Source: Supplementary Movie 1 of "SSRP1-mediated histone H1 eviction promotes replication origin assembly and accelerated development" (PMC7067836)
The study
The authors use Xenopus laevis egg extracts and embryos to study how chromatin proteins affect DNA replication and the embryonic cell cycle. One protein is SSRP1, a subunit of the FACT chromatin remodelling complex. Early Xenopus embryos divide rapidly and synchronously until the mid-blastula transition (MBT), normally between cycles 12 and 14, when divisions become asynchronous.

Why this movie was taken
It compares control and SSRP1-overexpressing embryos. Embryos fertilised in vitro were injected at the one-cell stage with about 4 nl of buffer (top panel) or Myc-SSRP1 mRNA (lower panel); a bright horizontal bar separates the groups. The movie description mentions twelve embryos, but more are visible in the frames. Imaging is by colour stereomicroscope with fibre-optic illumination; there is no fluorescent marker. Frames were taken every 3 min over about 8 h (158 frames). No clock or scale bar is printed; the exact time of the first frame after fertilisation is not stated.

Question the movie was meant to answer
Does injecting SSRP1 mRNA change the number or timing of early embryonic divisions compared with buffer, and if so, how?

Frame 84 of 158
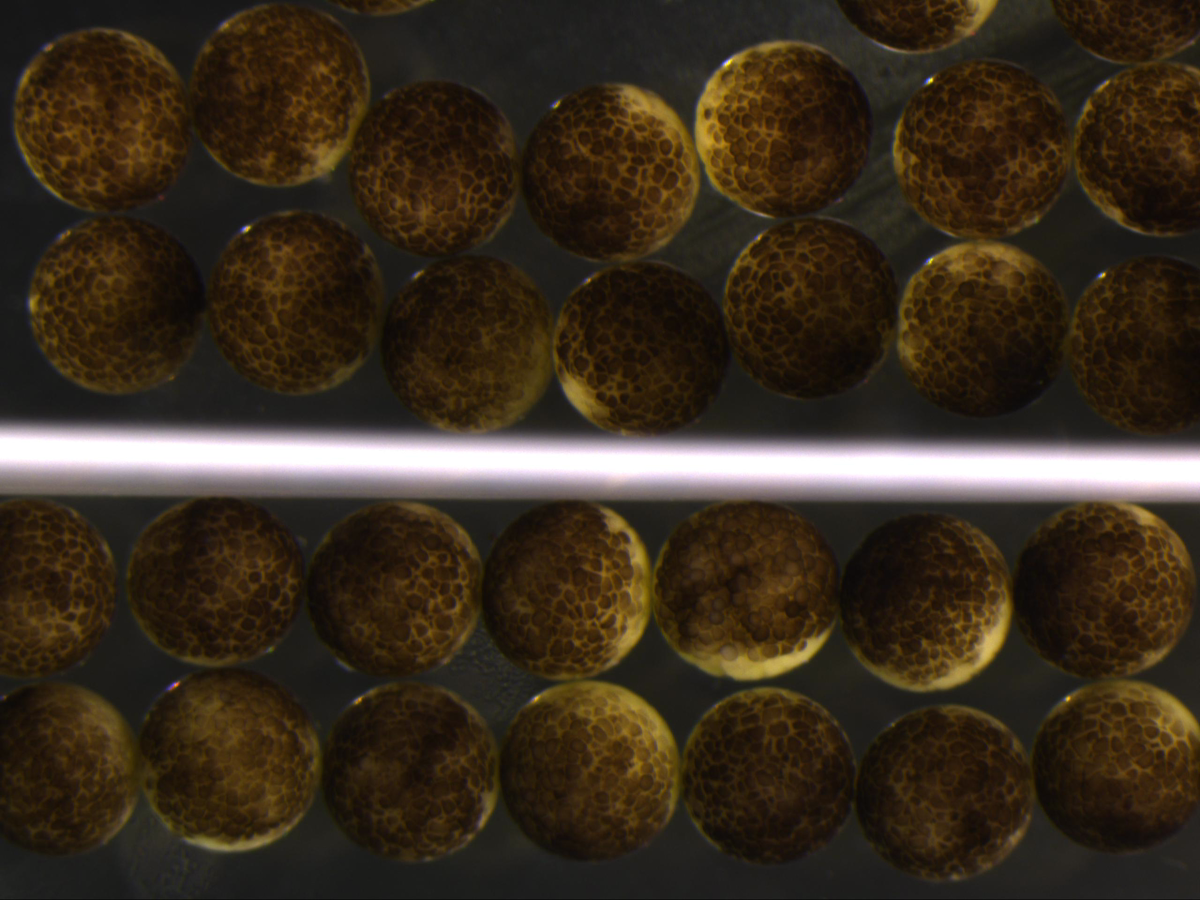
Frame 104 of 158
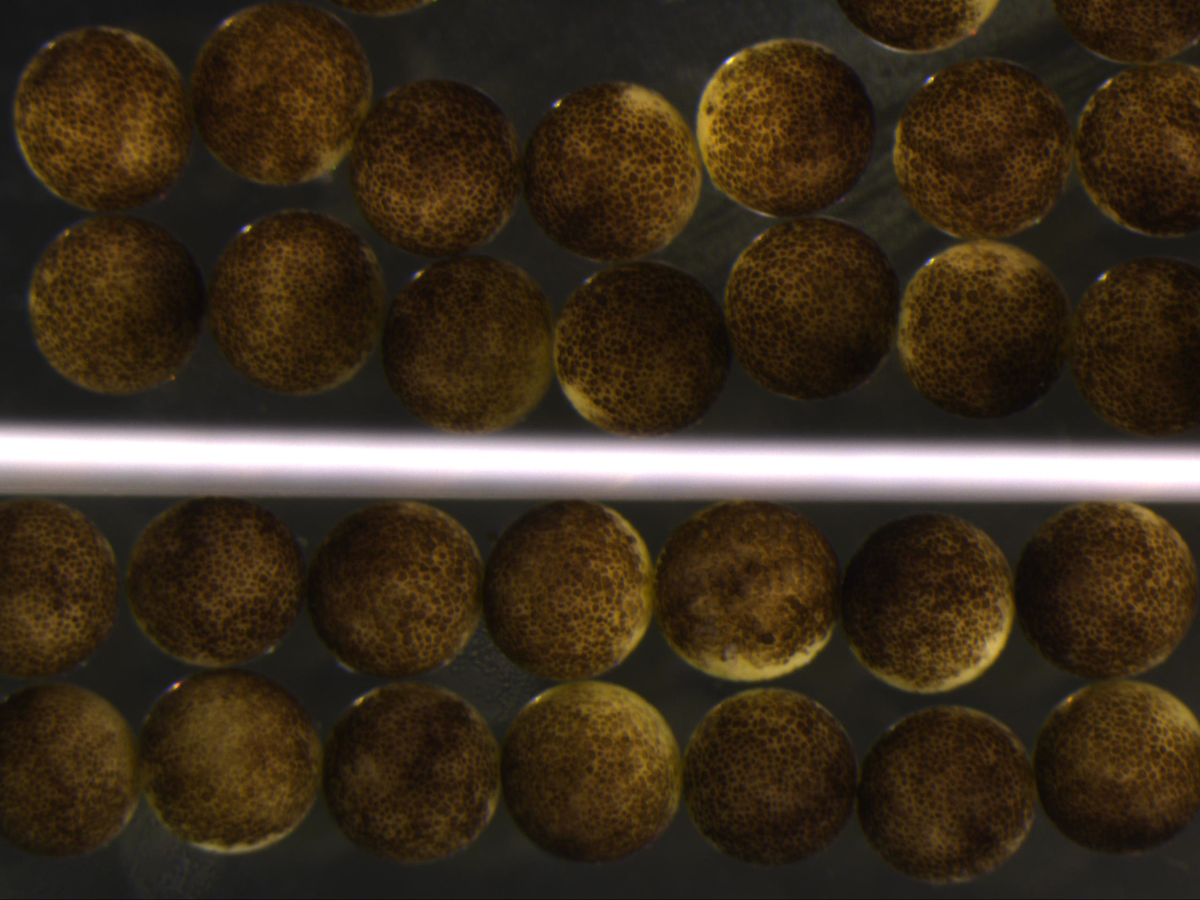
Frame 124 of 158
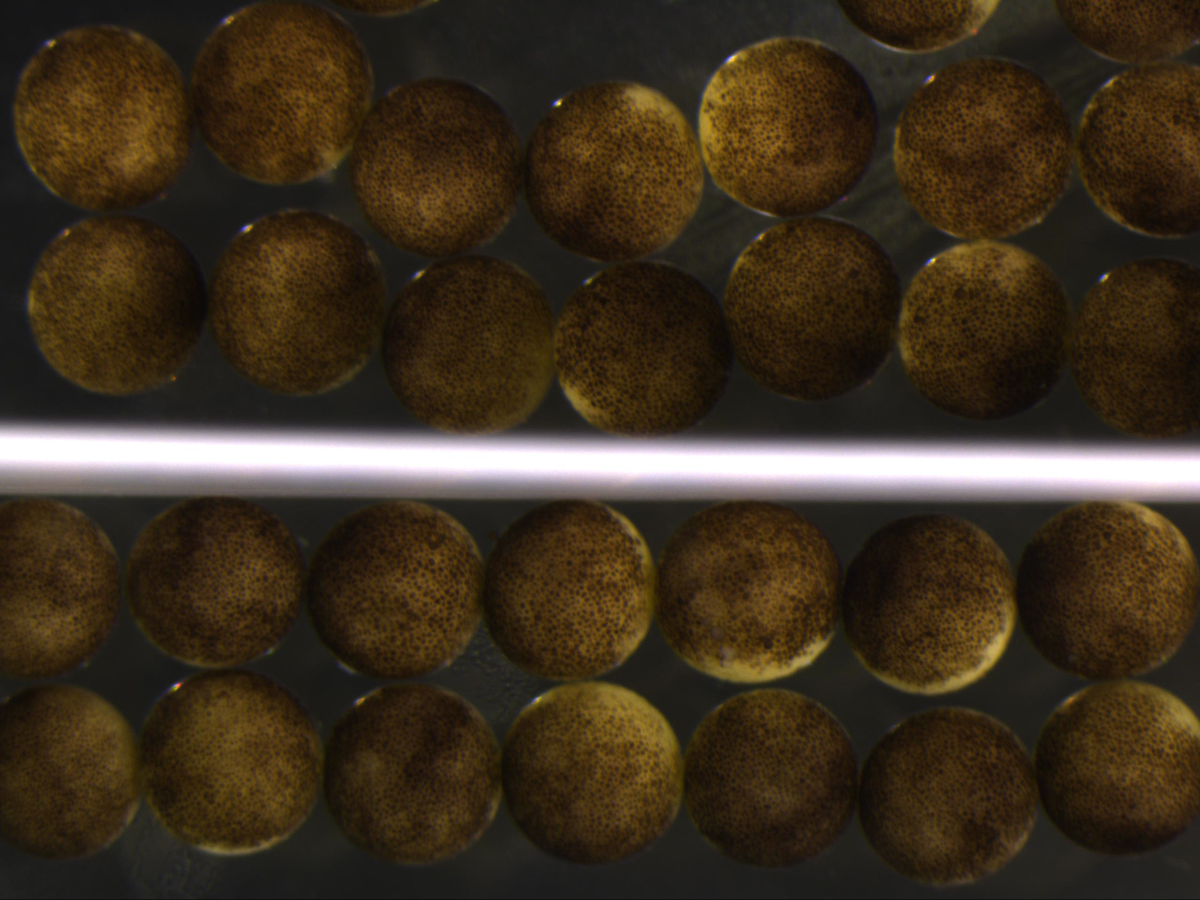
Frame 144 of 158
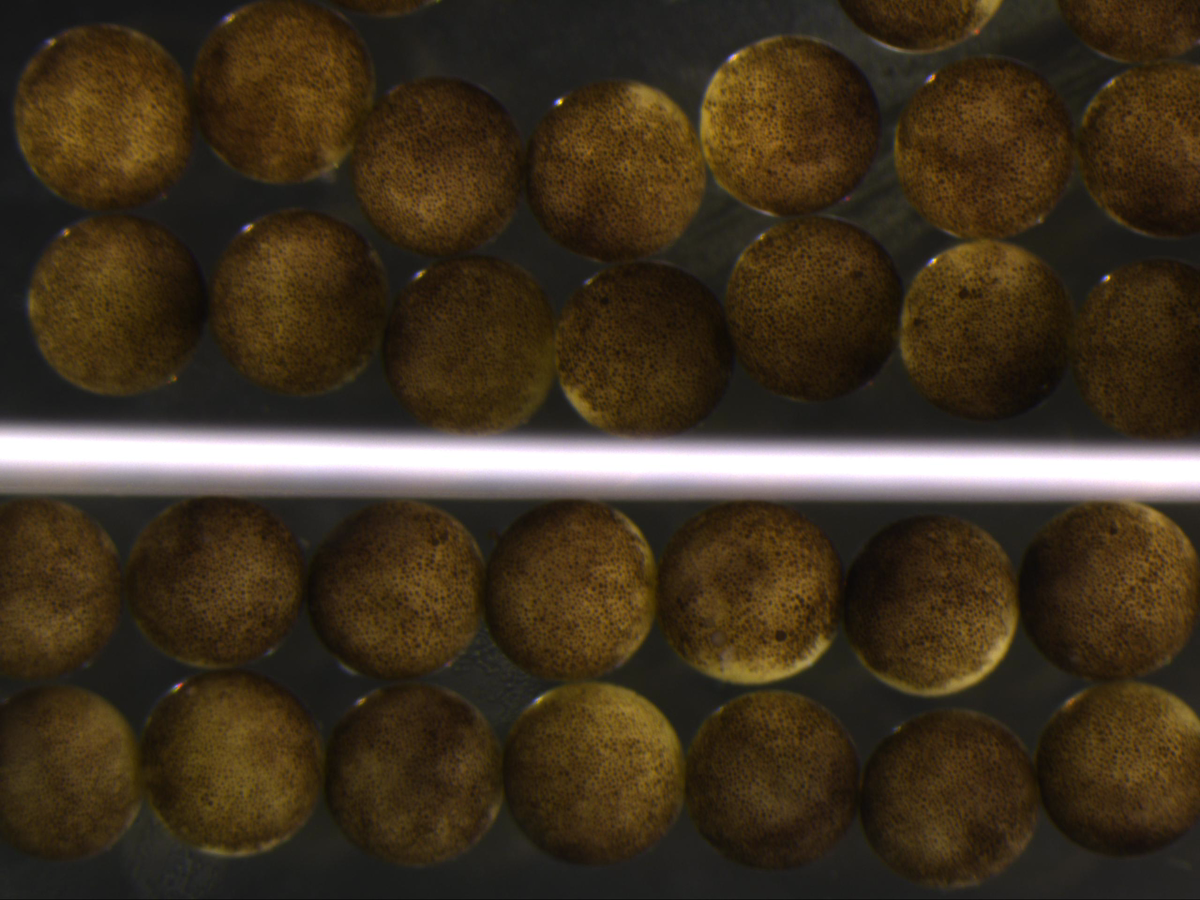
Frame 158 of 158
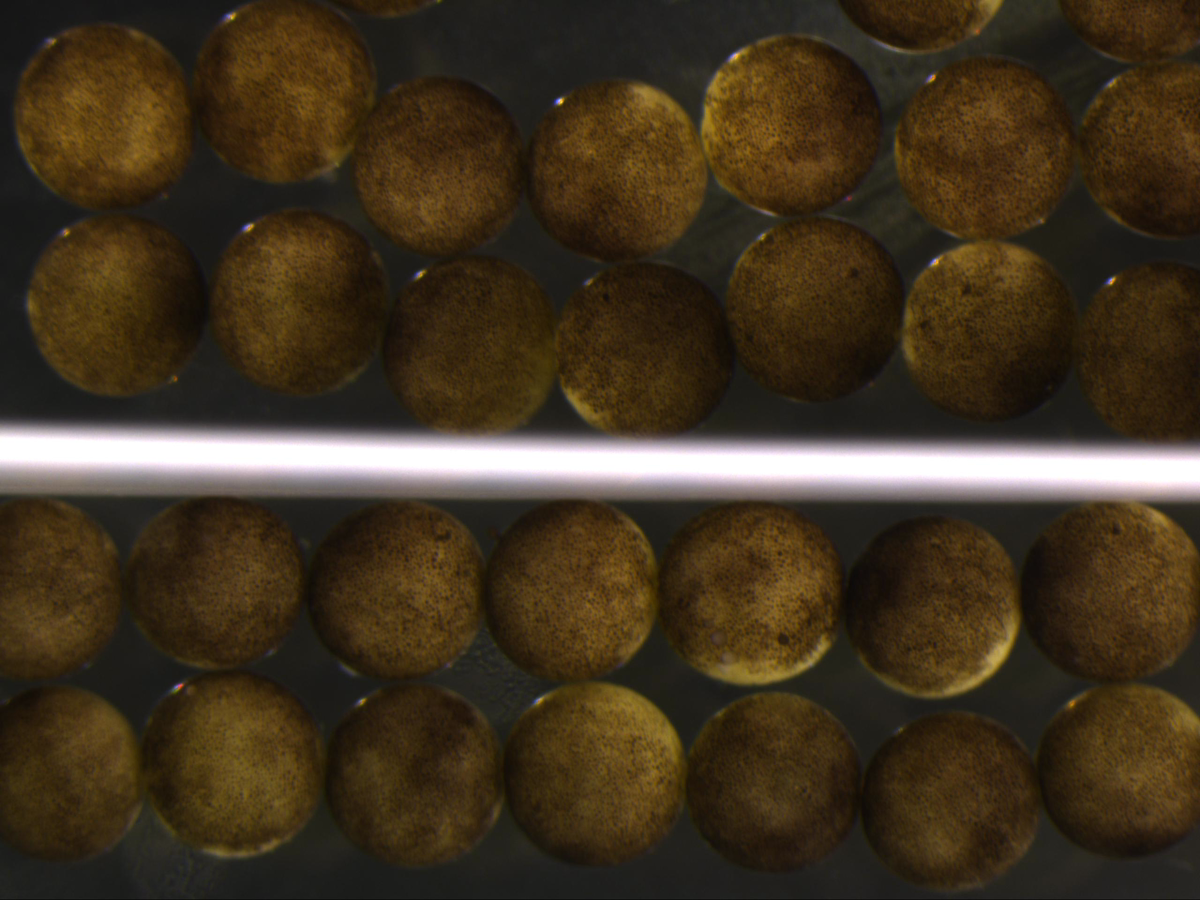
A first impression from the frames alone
SSRP1 lag grows slightly as the cycle lengthens, opposite to a prolonged fast cycle. According to the notes, pre-MBT pace matches (27.3 against 27.1 min) and the SSRP1 embryos keep an offset of about 3 min. Later intervals are 34 against 33 min and 47 against 43 min, so the offset widens just when replication factors or histones should be limiting. Extra SSRP1 removing a replication limit would predict shorter late intervals at the surface. Excess SSRP1 without its partner SPT16 could instead disturb FACT balance and slow S phase, or the group may simply be less healthy. Deep cells are hidden, so they could behave differently.

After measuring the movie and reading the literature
SSRP1 embryos lag slightly; late slowing not shown
Frog embryos given extra SSRP1 divide about 4 to 8 minutes behind controls in this movie, but once divisions lengthen they do not measurably slow more, or less, than controls at the surface.

Early frog embryos divide in surface waves that lengthen and blur at the mid-blastula transition. The first reader saw SSRP1 embryos about 3 min late and falling further behind as cycles lengthen, and suggested disturbed FACT balance.

What cannot be tested comes first. There is no control mRNA, no SSRP1 with SPT16, no interleaving of groups, and deep cells and S phase are hidden. Cause is therefore untested.

I timed waves in 14 buffer and 14 SSRP1 embryos from local frame-to-frame change, which shows each cleavage plainly to about frame 123. The lag is there: 3.8 min near frame 42, with 11 of 14 SSRP1 embryos later than the control median, 6.3 min near frame 97 and 8.2 near frame 123, 12 of 14 each.

The widening in the reader's window is not established. The lag grows 1.9±3.9 min from frame 97 to 123, p=0.34. The two intervals, 33.2 v 33.7 and 44.0 v 45.4 min, match the reader's means but differ within scatter (p=0.48, 0.45), with 10 and 11 of 14 above the control median. The second leans longer in all eight settings and passes 0.05 in one. Power is 70% for 4 min, so a small effect could be missed.

One result goes against a plain carried-over lag. The last fast interval, ending near frame 97, is about 1 min longer in SSRP1: 14 of 14 above the control median, p=0.008, supported by most estimators. It was found after looking at nine intervals; adjusted p is 0.066. It is absent with delta-NTD and only leans with NTD (13 of 14, p=0.12). I keep it as a lead.

In the other movies the later slowing interval leans shorter in treated embryos, not significantly.

The source paper plots a small SSRP1 lag in Fig. 6b and again in Supplementary Fig. 5c, widening by eye, without comment. That agrees with the reader's direction. Fig. 7c reports shorter cycles 15 and 16. In this movie a 5 min shortening is disfavoured by all nine estimates, but the authors tracked single cells in a different setup, so this limits this movie only. I cannot count a late extra division, since my cell-scale measure does not respond to the last wave.

Verdict: lag real and already plotted; late widening not shown; FACT imbalance has no direct evidence. A fair test needs a control mRNA, interleaved embryos, SSRP1 plus SPT16 and blind single-cell tracking from cycle 11.

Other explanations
1. SSRP1 slows cycles as they begin to lengthen, one cycle earlier than the reader said. For: 14 of 14, p=0.008, many estimators, both SSRP1 rows (29.3, 28.8 v 28.0, 28.0 min). Against: post hoc, adjusted p=0.066; next intervals not clearly longer; Movie 3 only leans; no control mRNA. About 15%, mechanism untested.
2. FACT imbalance lengthens AB and BC (reader). For: BC lean, one of eight settings. Against: AB, CD and A-C null. About 5%.
3. SSRP1 shortens cycle 15 by ~5 min in this movie (authors' direction, Fig. 7c). Against: a 5 min BC shortening is disfavoured in all nine estimates (p<0.0001 to 0.022). Caveat: authors tracked single cells of four embryos on another system; cycle matching is mine. About 5% here.
4. One sick embryo: removing it keeps most of the lag and of the last-fast effect. Under 5% alone.
5. View or position artefact: disc size changes the estimates and rows differ; likely contributes.

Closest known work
PMC7067836 (opened): nearest; same movie. Lag plotted in Fig. 6b and Supp. Fig. 5c; Fig. 7c says late cycles shorten. Left as new: only per-embryo wave intervals for this movie, mostly null, plus a tentative 1 min lengthening one cycle earlier.
PMC5505860 (opened, passages): same assay with limiting replication factors or dominant-negative Chk1; no SSRP1.
PMC5554259 (opened, passages): animal-pole time-lapse with altered nuclear size and ploidy; premature or delayed lengthening; different cause.
PMC6028955, PMC2176066 (abstract openings only): SSRP1 acting without SPT16, biochemical; Wee1 mRNA in Xenopus embryos.

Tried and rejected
Splices or repeated frames: none seen. Contrast and brightness as clocks: weaker. Automatic chaining mis-indexed one control embryo, which hid the BC lean; fixed. Comb tracking of Movies 2 and 3 lost waves; replaced by hand seeds. Wave C and D height and width as a synchrony test: no difference (p=0.22-0.52); wave A wider in SSRP1, 13.9 v 11.1 min, p=0.043 uncorrected. Fast pace as explanation of the lag's growth: withdrawn as circular. Cell scale as evidence against an extra division: withdrawn, it does not respond to wave D. Last fast interval as a firm finding: not kept, adjusted p=0.066.

